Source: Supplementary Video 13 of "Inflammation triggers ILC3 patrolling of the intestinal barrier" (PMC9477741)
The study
The authors use intravital two-photon imaging of the small intestine in anaesthetised mice to follow group 3 innate lymphoid cells (ILC3s), and test how T cells, chemokines and other local signals affect their behaviour.

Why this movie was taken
CCL25 is a chemokine that binds the receptor CCR9. Rag2−/− RorcGFP Il22TdT mice, which lack their own T and B cells, received T cells from Ccr9−/− donors about two weeks earlier; no reporter is described for these T cells. Ileum villi were filmed before and after intravenous injection of a CCL25-blocking antibody together with Hoechst. Green is RorcGFP (ILC3s), red is Il22TdT (reporter of Il22 expression), blue is Hoechst (nuclei). There is one view, with title cards; the first says 'Before injection'. Frames are 2D projections of a volume typically 40–60 µm thick (7 µm steps), typically taken every 60 s. The printed clock, apparently min:s, reads 80:10 at the end; its zero point is not stated. Scale bar 50 µm.

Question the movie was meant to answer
Does blocking CCL25 affect the behaviour of villus ILC3s in mice carrying Ccr9−/− T cells, and if so, how?

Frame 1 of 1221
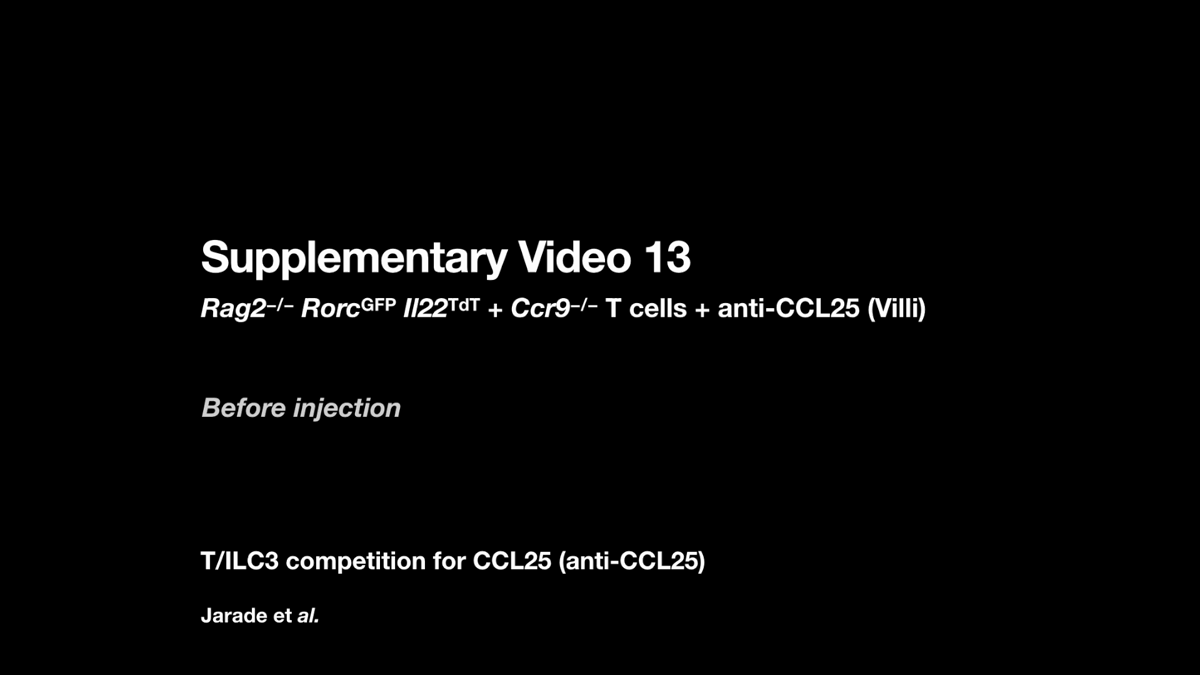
The small-intestinal villus is a finger of lamina propria, with capillaries and a lacteal, wrapped in a single layer of epithelium. Among its resident lymphocytes are ILC3s, which express the transcription factor RORγt and are marked here by RorcGFP. From other work, they secrete IL-22 in response to cytokines such as IL-23 and IL-1β, and IL-22 drives the epithelium to make antimicrobial and barrier proteins; Il22TdT reports cells expressing that gene. Small-intestinal epithelium makes CCL25, which guides lymphocytes bearing CCR9.

The host's Rag2 loss leaves it without its own T and B cells, so the transferred T cells are its T-cell compartment. Lacking CCR9, they cannot respond to CCL25 or remove it through that receptor, while host ILC3s keep an intact Ccr9 gene. The card's phrase "T/ILC3 competition for CCL25" states the hypothesis: with the competitor disabled, more CCL25 may reach ILC3s and probably stimulate their movement. If so, the antibody should slow them; if other cues drive them, they should carry on.

This opening card shows no tissue. It places the villus in its untreated state, before antibody and Hoechst, so CCL25 should still be available, but ILC3 motility and Il22 expression cannot yet be judged.

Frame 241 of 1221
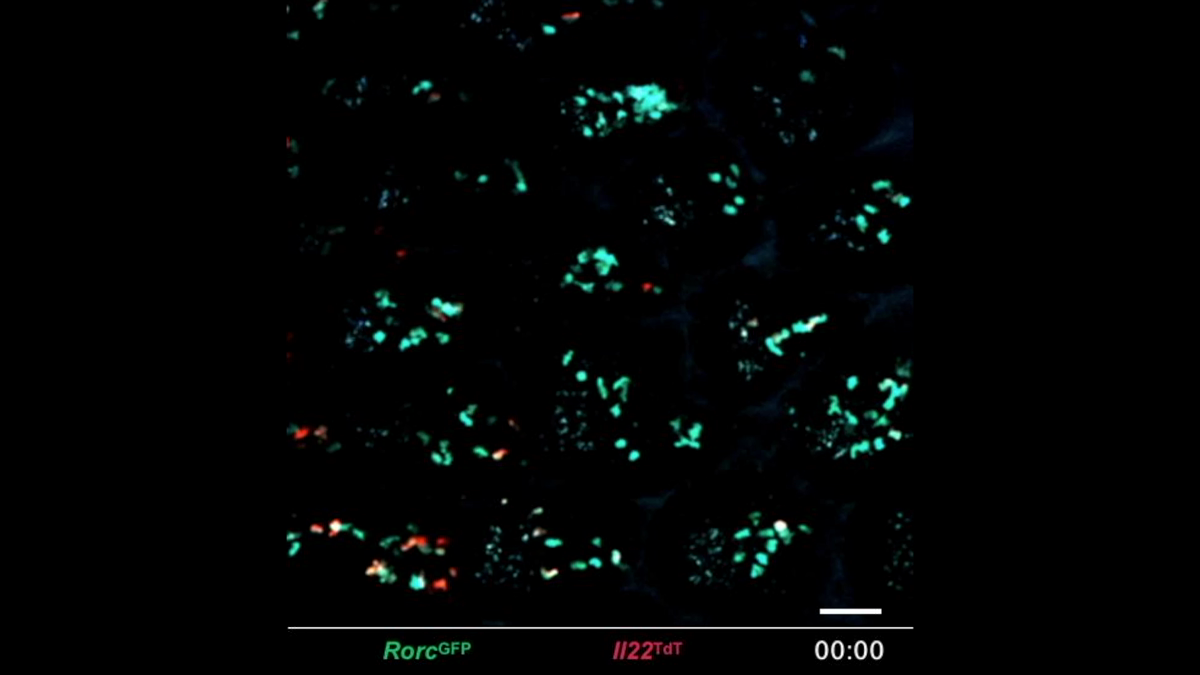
Before CCL25 is blocked, ILC3s populate the cores of many neighbouring villi, in groups of a few to a couple of dozen RorcGFP-positive cells. The dark bands between groups are probably unlabelled epithelium and lumen. Because the host cannot make its own T cells and no reporter is described for the donor T cells, these GFP cells are most likely ILC3s. Donor T cells are probably present among them, unseen.

Il22 expression is patchy: a minority of cells carry Il22TdT, often together with GFP, and they are most frequent in a few villi at one side of the field. This suggests that activating signals such as IL-23 differ locally, although a stable reporter could also reflect past expression. Cells with little GFP may be ILC3s with low Rorc or other host IL-22 producers.

Some ILC3s are rounded and others elongated, a shape compatible with crawling, but this first time point cannot show movement. The fine speckles beside many groups precede Hoechst, so they are probably autofluorescence rather than stained nuclei.

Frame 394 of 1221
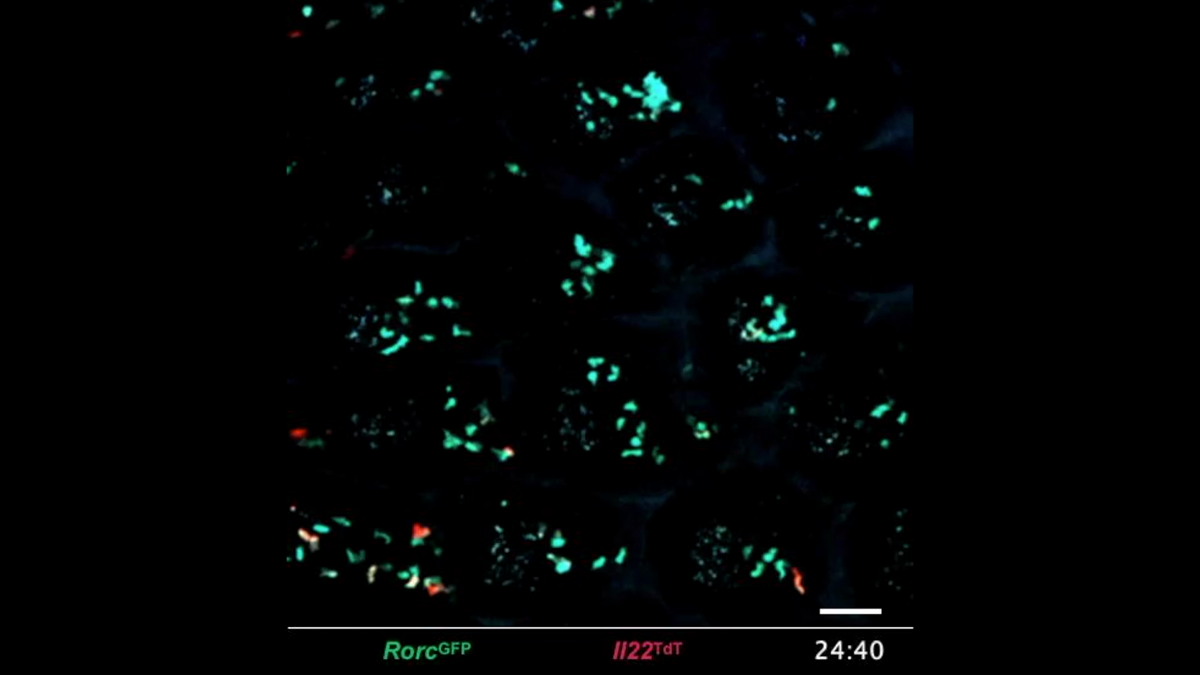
Before the antibody, the ILC3s are actively patrolling: over nearly 25 minutes most groups rearrange, as cells elongate, round up, gather and disperse. The speckles within the villi hold nearly the same positions, so gut movement cannot account for this. It supports the earlier reading of elongated ILC3s as crawling, and the speckles as fixed autofluorescence.

The traffic stays largely within each villus, as expected if lamina propria cells are confined by the epithelium. One villus at the edge of the field goes from about twenty ILC3s to a handful while its speckles remain, so cells probably moved out of the imaged volume, though a small depth shift could contribute. One dense cluster keeps its core in place, perhaps held by local adhesion or crowding.

Il22TdT-positive cells also change position, so Il22 expression and movement can coexist. This baseline motility fits CCL25 reaching ILC3s without competition from T cells, but does not show that CCL25 drives it.

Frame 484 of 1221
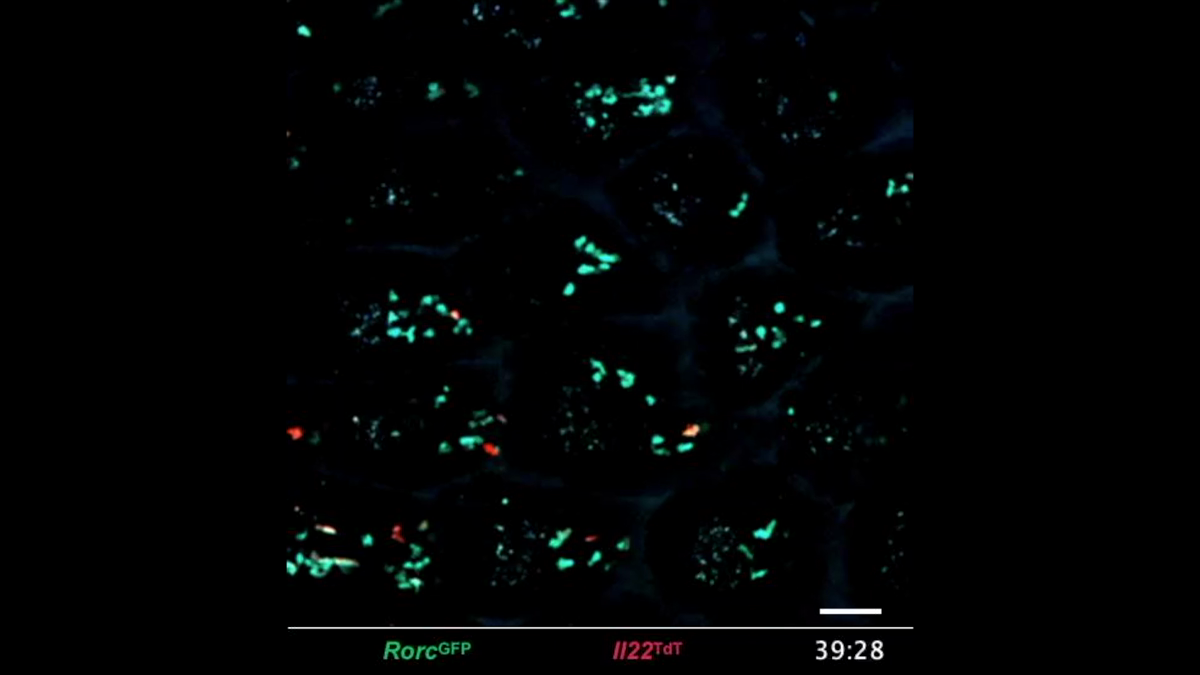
Still with CCL25 available, the ILC3s keep crawling for another 15 minutes with no obvious slowing, while the autofluorescent speckles hold their places. No nuclear Hoechst stain has appeared, so this is probably still baseline.

The dense cluster changes the earlier reading. It stays packed for about seven minutes, then opens within a few more into separate cells, and another group also loosens. Lasting adhesion is therefore unlikely; these look like temporary gatherings, perhaps around a local cue or antigen-presenting cell.

Il22TdT-positive cells appear in two villi and then shift position, while one bordering another villus fades from view. A bright cell appearing within about 2.5 minutes is too quick for new reporter synthesis and maturation, so these cells probably moved through the imaged depth rather than switching Il22 on or off. One strongly Il22TdT-positive cell at the field edge, with little GFP, hardly moves, so Il22-reporter cells differ in motility.

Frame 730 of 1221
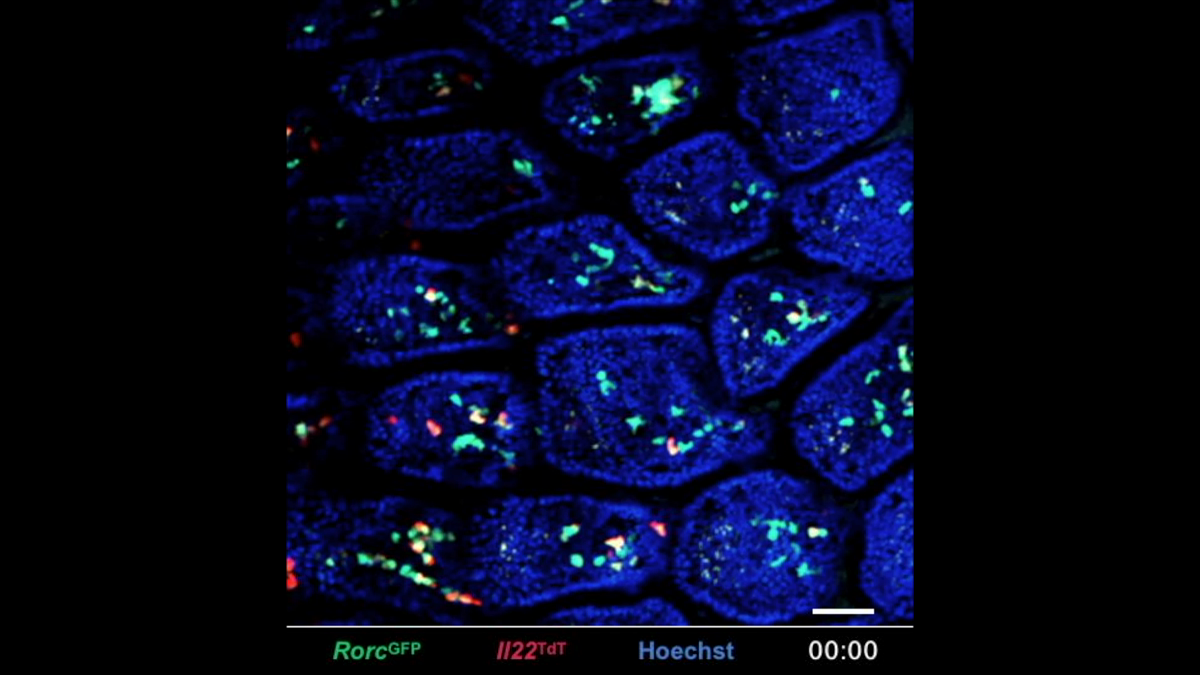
The mouse has now received the CCL25-blocking antibody with Hoechst, and the card places the restarted clock at 0–80 min after injection. Hoechst has already reached nuclei throughout the villi, so the circulation is delivering injected molecules. The antibody is far larger and probably leaves the capillaries more slowly, so this staining does not prove that CCL25 is neutralised in the tissue.

The nuclei outline each villus's epithelial sheet and place the ILC3 groups inside, supporting their confinement to separate villi. The speckles keep their places, so these are the same villi.

ILC3s have regrouped during the unfilmed gap: one villus now holds a compact cluster where cells were looser, while others show strings of cells, perhaps along vessels or matrix. More cells carry Il22TdT, often with GFP. Since the gap's length is unknown, this could reflect new expression, cell arrival, or changed depth or detection; it cannot be credited to blockade. Motility after the antibody remains to be seen.

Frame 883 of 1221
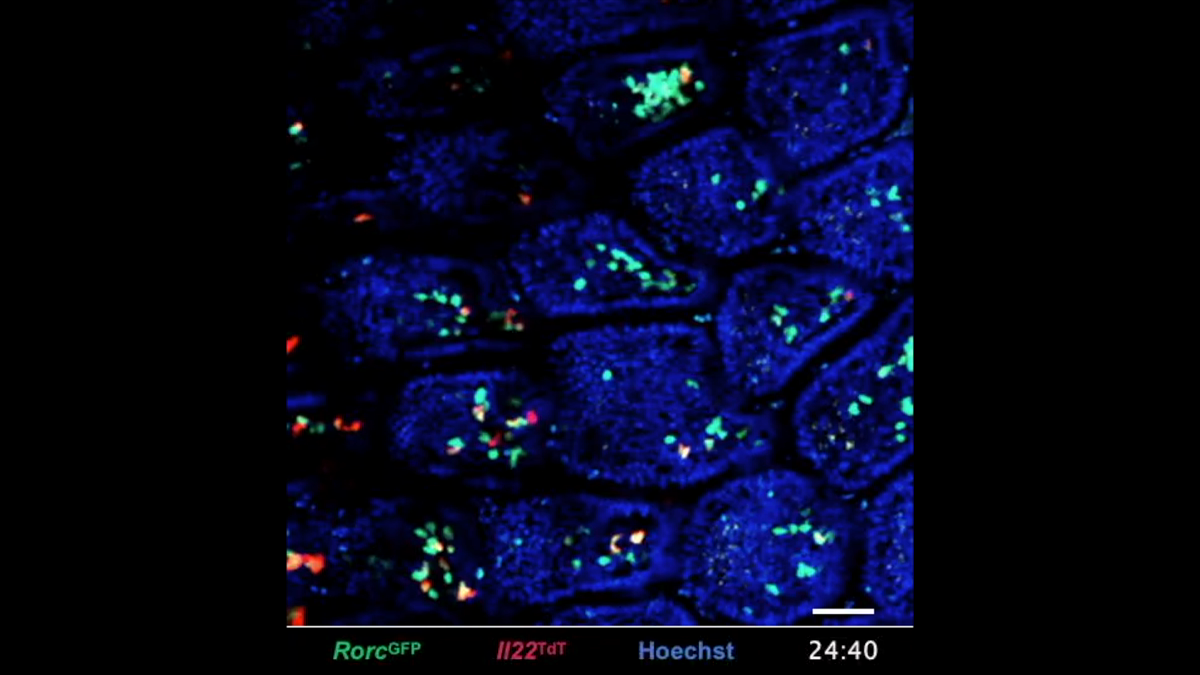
Within 25 minutes of CCL25 blockade the ILC3s lose much of their motility, as expected if CCL25 had been driving their patrolling. For about ten minutes they crawl almost as before, averaging roughly 2.6 µm/min against 2.9 µm/min before injection: a diagonal string of cells in one villus breaks up within about four minutes, and elongated neighbours relocate. Between about 10 and 15 minutes most cells become compact and hold their places, and the typical speed falls to about 1.2 µm/min. The change appears in almost every villus, so it is not a local event, and the delay would suit an antibody that must leave the vessels and bind the chemokine. In the large central villus, a lone round ILC3 and an Il22TdT-positive cell near the narrow end barely shift. A minority still rearranges.

The compact cluster persists but spreads a little and changes its ragged outline, so such gatherings can outlast the one that dispersed before injection.

Il22TdT persists, but a stable reporter could hide falling Il22 transcription. The tissue drifts only 2–3 µm; dimming nuclei and cells suggest small depth shifts, so disappearing cells need not have left. Hoechst, light or anaesthesia could add to the slowing, but in the study's isotype-antibody movie, also with Hoechst, ILC3s keep about 2 µm/min over this period.

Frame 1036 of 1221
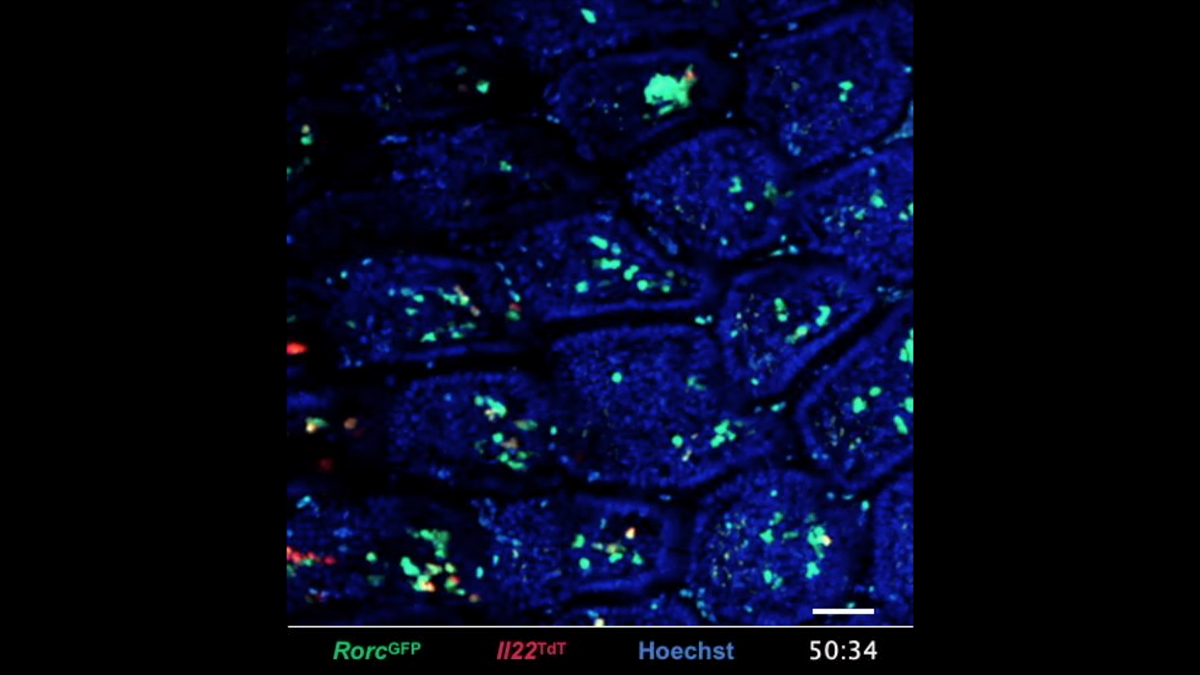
Under CCL25 blockade the ILC3s stay slow for a further 26 minutes, typically near 1 µm/min, about a third of their speed before injection. In the large central villus, the lone round ILC3 and several cells in the group near its edge stay almost in place, and the triangular villus above changes little in the last nine minutes. That fits sustained loss of chemokine drive. It is not complete: at the field edge one ILC3 group spreads, forms an arc of elongated cells by about 45 minutes, then bunches again, and another edge villus also keeps rearranging. Other cues, or residual CCL25, probably sustain this movement.

The compact cluster contracts, so it is long-lived, perhaps held by contacts or a local attractant.

Il22TdT signal drops abruptly near 40 minutes, by over a third between two successive time points, just as nuclear signal rises and other ILC3s come into view. A change that sudden across many villi is a shift of imaged depth or detection, not Il22 silencing, because tdTomato protein is too stable to vanish in a minute.

Bright Hoechst-positive bodies also accumulate around the villi, possibly dying or shed cells. Similar bodies gather in the study's isotype-antibody movie, so they are probably unrelated to CCL25.

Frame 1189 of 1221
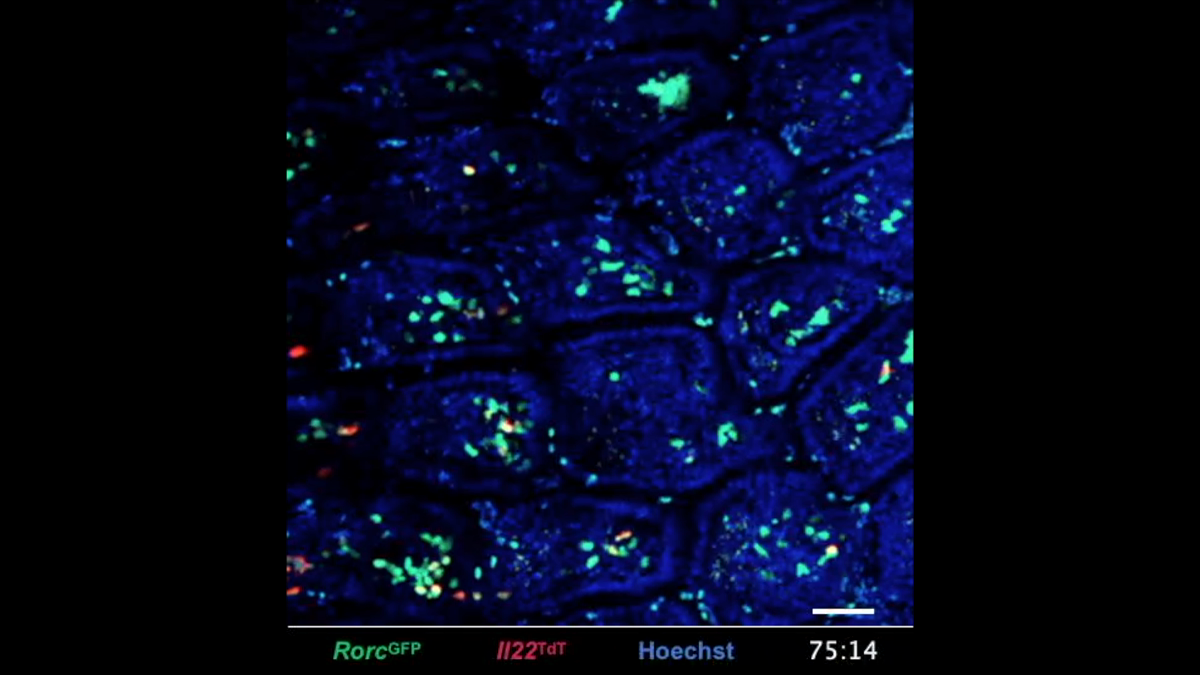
Over an hour into CCL25 blockade, most ILC3s remain nearly stationary while a minority crawls. The typical speed is now about 0.8 µm/min, and about one followed cell in twenty is displaced by more than 8 µm in five minutes, against about four in ten before injection. The lone round ILC3 has held its place for about 50 minutes, the group beside it keeps its layout, and the compact cluster remains. Motility is not abolished: in the lower edge villus the group opens into an arc, scatters and bunches again by about 75 minutes, and in a small villus across the field cells line up into a strand near 63 minutes, then thicken into a clump, perhaps guided by vessels or matrix.

An Il22TdT-bright cell enters one group from its side at about 54 minutes and advances roughly 30 µm in under four minutes, so its migration machinery still works. This coexistence argues against uniform failure from anaesthesia or light, and fits strong but incomplete dependence on CCL25 or incomplete blockade.

Il22TdT signal fluctuates as such cells pass but does not regain its level before 40 minutes, so the changed depth or detection probably lasts, with some bleaching possible.

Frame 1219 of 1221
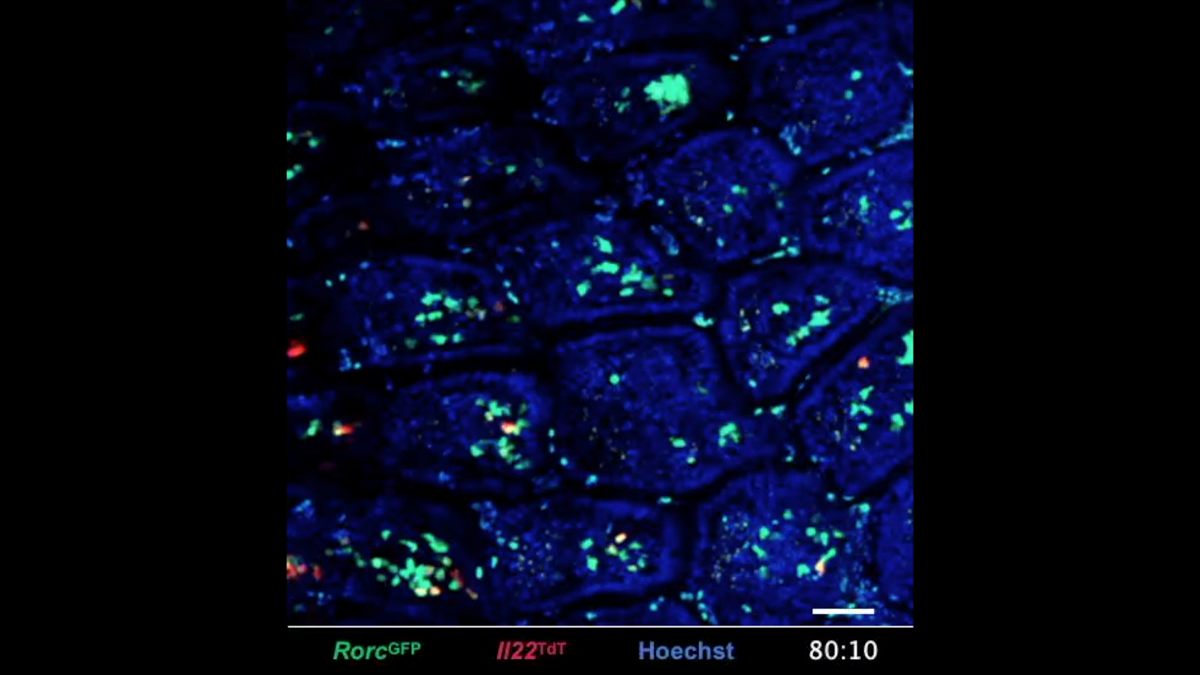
At the end of the post-antibody recording, 80 minutes after injection by the title card, most ILC3s are still nearly stationary, at about 0.8 µm/min, and there is no sign of recovery. The lone round ILC3 and the core of the compact cluster stay in place, although the cluster rounds up and a few cells now lie beside it, perhaps departing or arriving from another depth.

A few cells move. In the lower edge villus, the packed group opens again over five minutes into more separate cells. In a villus at the opposite edge, an Il22TdT-positive cell advances steadily by about 19 µm, roughly 4 µm/min, faster than the typical ILC3 before injection, so blockade has not disabled crawling itself. Another, in the villus below, elongates and shifts only near the end.

This pattern fits patrolling that depends largely on CCL25, with other cues or incomplete neutralisation sustaining the rest. In the study's isotype-antibody movie ILC3s still move at about 2 µm/min through most of this period, so long imaging and Hoechst alone are unlikely to explain the loss, though those mice received no T cells.

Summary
ILC3s reside in the villus core, and the epithelium keeps each group within its own villus. Before CCL25 blockade, over about 40 minutes, ILC3s crawled at about 2.9 µm/min without slowing, gathering and dispersing while autofluorescent specks stayed in place. A minority carried Il22TdT, mainly in villi at one side of the field. After an unfilmed gap and injection, the clock restarted with nuclei already Hoechst-stained; the card labels this record 0–80 min post-injection. For about ten minutes ILC3s moved almost as before (2.6 µm/min). Between about 10 and 15 minutes they rounded up and settled in nearly every villus, falling to about 1.2 µm/min and then to about 0.8 µm/min, with no recovery by 80:10. A minority kept moving: groups in edge villi rearranged, and single Il22TdT-positive cells crossed 20–30 µm. A compact ILC3 cluster remained throughout the post-injection period.

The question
Yes: after the CCL25-blocking antibody, villus ILC3s slow to less than a third of their earlier speed, without every cell stopping. The share of followed cells displaced by more than 8 µm in five minutes falls from about 41% to about 5%. The study's other movies make imaging time and Hoechst unlikely as the main cause. With Ccr9−/− T cells and no antibody, ILC3s keep about 3 µm/min for 75 minutes (Video 12). With isotype antibody and Hoechst, they ease from 2.9 to about 2 µm/min and slow further only after 90 minutes (Video 11). With anti-CCL25 but no T cells, they slow to about 0.8 µm/min by 40–80 minutes (Video 10). This fits CCL25 driving ILC3 patrolling when T cells lack CCR9. The limits are one field per condition, isotype mice without T cells, and approximate tracking in dense groups. The movie does not itself prove competition, which needs the comparison with CCR9-sufficient T cells, and persistent Il22TdT cannot show whether Il22 transcription changed.

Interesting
1. A dense ILC3 cluster opened before injection, yet a compact one occupied the same part of the same villus at 00:00 and remained at 80:10. A local niche, such as stromal or antigen-presenting cells, may gather ILC3s independently of CCL25. The recurrence is clear, the cause a guess; staining the imaged villus for CD11c, stroma and other chemokines would test it.

2. The slowing is uneven. Individual Il22TdT-positive cells still travelled at 4–8 µm/min after 50 minutes of blockade, as fast as any ILC3 needs for patrolling, while neighbours stood still. They may follow another chemokine, or may not be ILC3s, since some had little GFP. I am sure of the movement and unsure of the cause; staining for CCR9, other chemokine receptors and lineage markers would test it.

3. Bright Hoechst-positive bodies accumulated around villi after injection and persisted. They also gathered in the isotype movie, so CCL25 blockade is not needed. They may be shed or dying epithelial cells, or luminal microbes taking up dye; cleaved caspase-3, EpCAM and bacterial probes would distinguish these.

